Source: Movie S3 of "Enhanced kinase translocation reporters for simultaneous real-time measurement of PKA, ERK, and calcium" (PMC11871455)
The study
The authors build kinase translocation reporters for the kinases PKA and ERK, varying reporter size and nuclear import signal strength, and test them in cultured HEK293 cells and mouse sensory neurons. Such a reporter is designed to sit in the nucleus when its kinase is inactive and in the cytoplasm when it is active, so the cytoplasm/nucleus ratio is the readout.

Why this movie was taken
It is part of testing the ERK reporter with drugs acting on ERK and PKA signalling. HEK293 cells stably express eERK-KTR1.2/emiRFP670 (apparently the signal shown here, in orange-red) and a blue ER marker, ER/mTagBFP2, not evident in the frames seen. EGF (10 nM), which stimulates the ERK pathway, is added at 3 min; forskolin (Fsk, 3 µM), which activates PKA by raising cAMP, is added at 23 min. Single panel, live widefield imaging, 20× objective, 37 °C, one image per minute; the printed clock runs from 0 to 59 min. Labels name the drugs present. No scale bar is visible.

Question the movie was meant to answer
Does the distribution of the ERK reporter between nucleus and cytoplasm change after each addition, and if so how and how fast?

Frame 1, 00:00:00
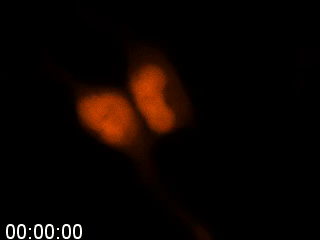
Both HEK293 cells are holding nearly all their ERK reporter in the nucleus, as expected if ERK activity is low before any drug arrives. The reporter, eERK-KTR1.2 fused to emiRFP670, carries an ERK docking site, nuclear import and export signals and phosphorylation sites. In KTRs generally, phosphorylation weakens import and favours export, while phosphatases reverse this, so its location reflects the running balance between kinase and phosphatase.

Here the reporter fills one rounded nucleus and one kidney-shaped nucleus, while the cytoplasm is only faintly visible, as a rim beside the indented nucleus and along the thin process stretching away from its neighbour. That dim cytoplasm leaves plenty of room for an increase. Some of the haze around the nuclei is probably widefield out-of-focus light, so the true ratio may be even lower.

EGF will test the route from EGF receptor through Ras, Raf and MEK to ERK; in many cells this fires within minutes and then partly adapts. Forskolin will then raise cAMP and activate PKA, which can inhibit ERK signalling through Raf-1 or promote it through Rap1 and B-Raf, depending on the cell. It also tests whether the reporter ignores PKA itself. One frame cannot show whether this baseline is stable.

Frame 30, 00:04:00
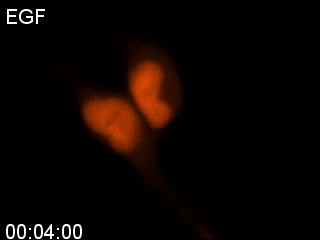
The ERK reporter has not clearly left either nucleus about a minute after EGF, so ERK output is still close to baseline at the level this reporter can show. The distribution held steady in both cells through the three minutes before EGF, which answers the earlier doubt: phosphorylation and dephosphorylation of the reporter were in balance. A lag is expected, because the receptor must drive Ras, Raf, MEK and ERK in turn, and then enough reporter must be phosphorylated and exported.

Cell shape changed sooner. Between 3 and 4 min the cell with the kidney-shaped nucleus drew in its angular far edge to a smooth curve, and its nucleus became more sharply bent; its neighbour's nucleus shifted toward the long process. EGF probably contributes through actin: in the study's companion movies cells also contract in the first image after EGF, while forskolin given first to resting cells barely moves them. Fluid addition may still add to it, since an ERK inhibitor addition also shifted cells somewhat. The slightly denser-looking cytoplasm may reflect this rounding rather than export.

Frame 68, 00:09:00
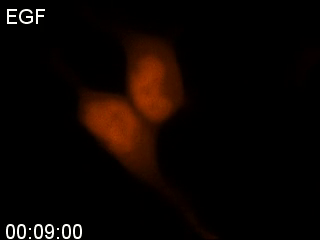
ERK is now active enough in both HEK293 cells to push its reporter out of the nucleus, so the EGF signal has passed through the receptor and the Ras-Raf-MEK cascade. From about 5 to 6 min the nuclei dim gradually while the cytoplasm fills in, most clearly between 7 and 9 min, around the indented nucleus and at the base of the long process. Opposite changes in the two compartments point to redistribution; bleaching would dim both. The response is still partial at six minutes after EGF, with the nuclei still more than twice as bright as their cytoplasm. The gradual slope probably reflects the pace of reporter phosphorylation and export as well as ERK activation, so ERK itself may have risen earlier.

The cell with the kidney-shaped nucleus has also spread again, regaining angular corners by 7 to 8 min. Its cytoplasm brightens as it spreads, so rounding cannot explain this gain. The re-spreading is probably EGF-driven actin remodelling at least in part, because companion-movie cells also contract and then spread after EGF; simple recovery from the fluid addition may contribute.

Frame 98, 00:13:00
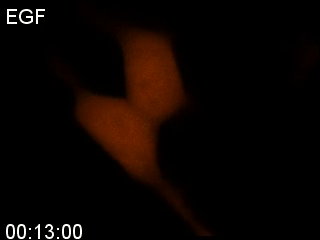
ERK activity stays high enough to keep emptying both nuclei, and ten minutes after EGF most of the reporter's nuclear preference is gone: nuclei that began four to five times brighter than their cytoplasm are now only about a third brighter. Both nuclei are still distinct at 10 min, lose their edges over 11 to 12 min, and by 13 min can hardly be told from the cytoplasm, which has brightened along with the long process. The reporter is therefore spreading through the whole cytoplasm rather than collecting around the nucleus.

Net export this long after EGF means phosphorylation still outweighs dephosphorylation, so any adaptation of the pathway has not yet pulled the reporter back. Widefield light sums the cell's depth, including cytoplasm above and below the nucleus, so the small remaining excess could partly be the thicker cell centre.

The two cells move nearly in step, probably because this EGF dose drives both strongly. Whether this is a plateau or a midpoint remains open.

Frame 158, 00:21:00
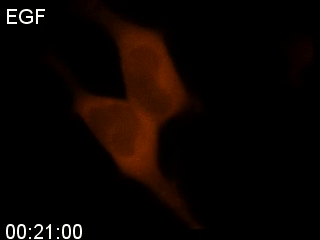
ERK activity has now reversed the reporter's distribution: both nuclei hold less than their cytoplasm, so the near-even state at 13 min was a midpoint, not a plateau. The compartments match at about 15 to 18 min, slightly earlier in the cell with the kidney-shaped nucleus; the nuclei are faint dark shapes by 17 min and deepen to 21 min, when the kidney-shaped nucleus shows again in negative, with reporter-rich cytoplasm in its notch. That notch is probably brightest because the cytoplasm is thick there.

Export still outpaces import 18 minutes after EGF, so phosphorylation remains favoured over dephosphorylation. ERK itself need not still be rising; a steady, or even partly adapted, level could keep emptying the nuclei while the reporter catches up. The remaining nuclear signal probably includes cytoplasm above and below.

The cell with the kidney-shaped nucleus also tapers into a more visible process at its far end, probably through both spreading and reporter filling. Forskolin may therefore arrive while the ratio is still climbing, so its effect must be judged against that trend.

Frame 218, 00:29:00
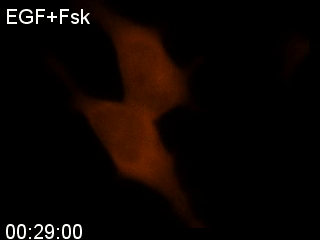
ERK activity is probably now falling in both cells, because export gives way to import almost as soon as forskolin arrives. The nuclei were still emptying at 23 min, when the cytoplasm stood about one and a half times brighter than the nuclei. They reach their darkest at about 24 min, brighten from 25 min as the cytoplasm dims, and by 29 min are only faintly darker. Dimming or soft focus alone would not raise the nuclei.

So sharp a turn in a rising trend, within one to two minutes of the drug, favours forskolin over adaptation to EGF, although no EGF-only record runs this long. It fits cAMP-activated PKA restraining Raf-1, an inhibition known from other cells [PMC6434832], leaving phosphatases to win. PKA does not drive net reporter export itself: in a companion movie, forskolin alone left the reporter nuclear for 20 minutes.

Shape changed at the same time: by 24 to 25 min the cell with the rounded nucleus had broadened toward its long process, and by 29 min its neighbour had put out a new fine projection. PKA can alter actin contractility, but fluid addition could also contribute.

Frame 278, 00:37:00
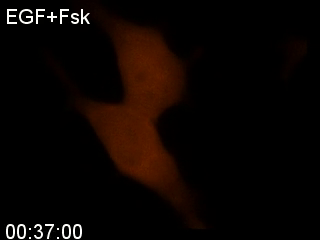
ERK activity has probably stayed reduced enough for import to keep outpacing export, so the reporter has gone from nucleus-poor to nearly even in both HEK293 cells. Their nuclei are still faint dark areas at 29 to 31 min, then lose their edges gradually. The cell with the kidney-shaped nucleus reaches evenness at about 33 to 35 min and tips slightly nuclear by 37 min; its neighbour keeps faint traces. Fourteen minutes after forskolin, both are far from the nuclear-rich baseline.

The shuttling machinery is probably not what makes this slow. In a companion movie, blocking ERK itself after EGF evened the compartments within two to four minutes and made the nuclei clearly bright within eight. The slower return here therefore suggests that forskolin lowers ERK activity only partly or gradually. Overall brightness also slips a little, perhaps through bleaching, but that alone would not erase the nuclear contrast.

A small dark spot persists within the indented nucleus, probably a nucleolus that excludes reporter. The same cell rounds off its side corner as the old projection there fades, while the newer one above it persists; a PKA effect on actin contractility is possible but untested here.

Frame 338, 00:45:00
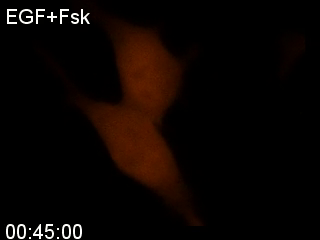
ERK activity has probably remained reduced after forskolin: in the cell with the kidney-shaped nucleus the reporter now clearly favours the nucleus, which is about 40% brighter than the cytoplasm in its notch. The nucleus gains while the notch and the cytoplasm where the two cells meet dim, so this is redistribution rather than bleaching. The other cell has lost its last dark nuclear trace and sits close to even.

Twenty-two minutes after forskolin both cells remain far from baseline, when the nuclei were four to five times brighter. Residual ERK activity is the likelier reason: in companion movies this reporter returns quickly and strongly when ERK itself is blocked, even in cells already given EGF and then forskolin. Thicker cell centres could produce part of the brightness.

Two dark spots, presumably nucleoli, can now be made out in the indented nucleus. The cleft between the cells also opens out into a shallower angle as both reshape at their contact, which may be ordinary motility.

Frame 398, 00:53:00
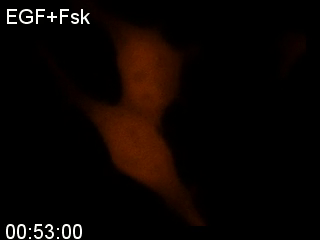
ERK activity has probably stayed reduced, with import still narrowly winning in both cells. The cell with the kidney-shaped nucleus gains only a little more nuclear preference, its nucleus holding its brightness as its cytoplasm fades along the side and toward the contact. Its neighbour, close to even at 45 min, now follows: its nucleus brightens from about 49 min while the surrounding cytoplasm holds or dims, leaving a mild nuclear preference by 53 min. Bleaching alone would not create these opposite trends, although the narrowing body of the second cell may thicken its centre.

The dark spots in the indented nucleus and the fainter one in its neighbour keep about the same contrast, as expected for nucleoli that exclude reporter.

Thirty minutes after forskolin, neither nucleus approaches its starting dominance. With EGF still present, some ERK signalling probably persists against PKA's restraint, since this reporter re-enters nuclei far faster when ERK itself is inhibited in companion movies.

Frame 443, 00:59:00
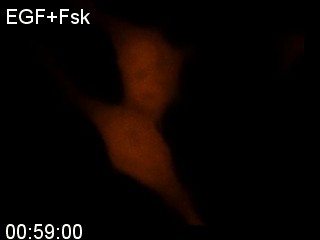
ERK activity has probably stayed reduced to the end, and the reporter moves only slightly in these last six minutes. The cell with the kidney-shaped nucleus holds a steady nuclear preference, its nucleus about 1.5 times brighter than the cytoplasm in its notch, so import and export there are nearly balanced. Its neighbour is still drifting the same way and is now mildly nuclear-rich, most clearly against the dim cytoplasm near the contact. The presumed nucleoli remain visible as dark spots.

Across the movie, EGF emptied the nuclei from two to three minutes after addition, reaching evenness by about twelve to fifteen and clear reversal by eighteen. The return began one to two minutes after forskolin, yet remains incomplete at 36. That fits PKA restraining an ERK pathway still driven by EGF. Late adaptation may also contribute, since steady EGF gives transient ERK activity in many HEK293 cells [PMC6057930] and no EGF-only record runs this long. A direct effect of PKA in exporting the reporter is unlikely, because forskolin alone left it nuclear in a companion movie.

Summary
The ERK reporter shuttles between nucleus and cytoplasm: phosphorylation favours export and phosphatases restore import, so its location follows that balance with a delay. In both HEK293 cells it began mostly nuclear, four to five times brighter there than in the cytoplasm, and stayed so to 3 min, consistent with low ERK activity. After EGF at 3 min, signalling presumably ran from the receptor through Ras, Raf and MEK to ERK. The nuclei began emptying at about 5 to 6 min, were only about a third brighter than the cytoplasm by 13, matched it at about 15 to 18, and kept emptying to about 24 min. After forskolin at 23 min the trend turned within one to two minutes: nuclei refilled from about 25 min and the compartments were nearly even by 33 to 41. The indented-nucleus cell then became nuclear-rich, levelling off by about 50 min, and its neighbour followed, mildly, from about 49 min. ERK activity therefore probably fell, perhaps through PKA acting on Raf-1 [PMC6434832], but neither cell regained its starting state. Overall signal also declined by about 15%, perhaps through bleaching.

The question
Yes, the distribution changed after each addition. The EGF response is clear: reporter left the nuclei from two to three minutes after addition, reached evenness by about twelve to fifteen and clearly reversed by eighteen (frames at 0, 9, 13 and 21 min). After forskolin it moved back slowly, beginning within one to two minutes and still incomplete at 36 (23, 25, 29, 45 and 59 min). The abrupt turn in a still-rising trend points to forskolin as the cause, and companion movies help: forskolin alone left the reporter nuclear for 20 minutes, so PKA does not export it, and EGF given after forskolin brought it only to near evenness. An ERK inhibitor given after EGF returned it much faster, so the incomplete recovery here probably reflects residual ERK activity. Adaptation to EGF could still contribute, because no EGF-only record runs past 20 minutes of EGF; in the companion, the PKA inhibitor H89 did not restore export. Only two cells are followed, and widefield overlap blurs the true ratio.

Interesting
1. The two cells left baseline nearly together but recovered out of step: the indented-nucleus cell became nuclear-rich from about 37 min and its neighbour only from about 49. Companion cells given EGF then forskolin also recover unevenly. They may differ in PKA response, phosphatase activity or residual ERK signalling. I am fairly sure of the delay, less of its size, since cell thickness could alter it. Confocal ratios in many cells, with PKA and ERK reporters together and an ERK inhibitor added late, would test this.

2. Cell shape changed before clear reporter movement: one cell rounded at 4 min and re-spread by 7 to 8. Companion cells also contract promptly after EGF, whereas forskolin given first barely moves them, so EGF probably acts on actin faster than ERK output appears here. I am confident of the change and moderately sure of the cause. Vehicle addition, an actin marker and MEK inhibition would separate fluid disturbance, EGF and ERK effects.

3. Recovery after forskolin was far slower than the reporter allows. Blocking ERK in a companion movie evened the compartments within two to four minutes and made the nuclei clearly bright within eight, so forskolin probably acts as a partial brake rather than an off switch. I am moderately sure, since the cells differ between movies; graded doses of forskolin and of a MEK inhibitor in the same cells would test it.

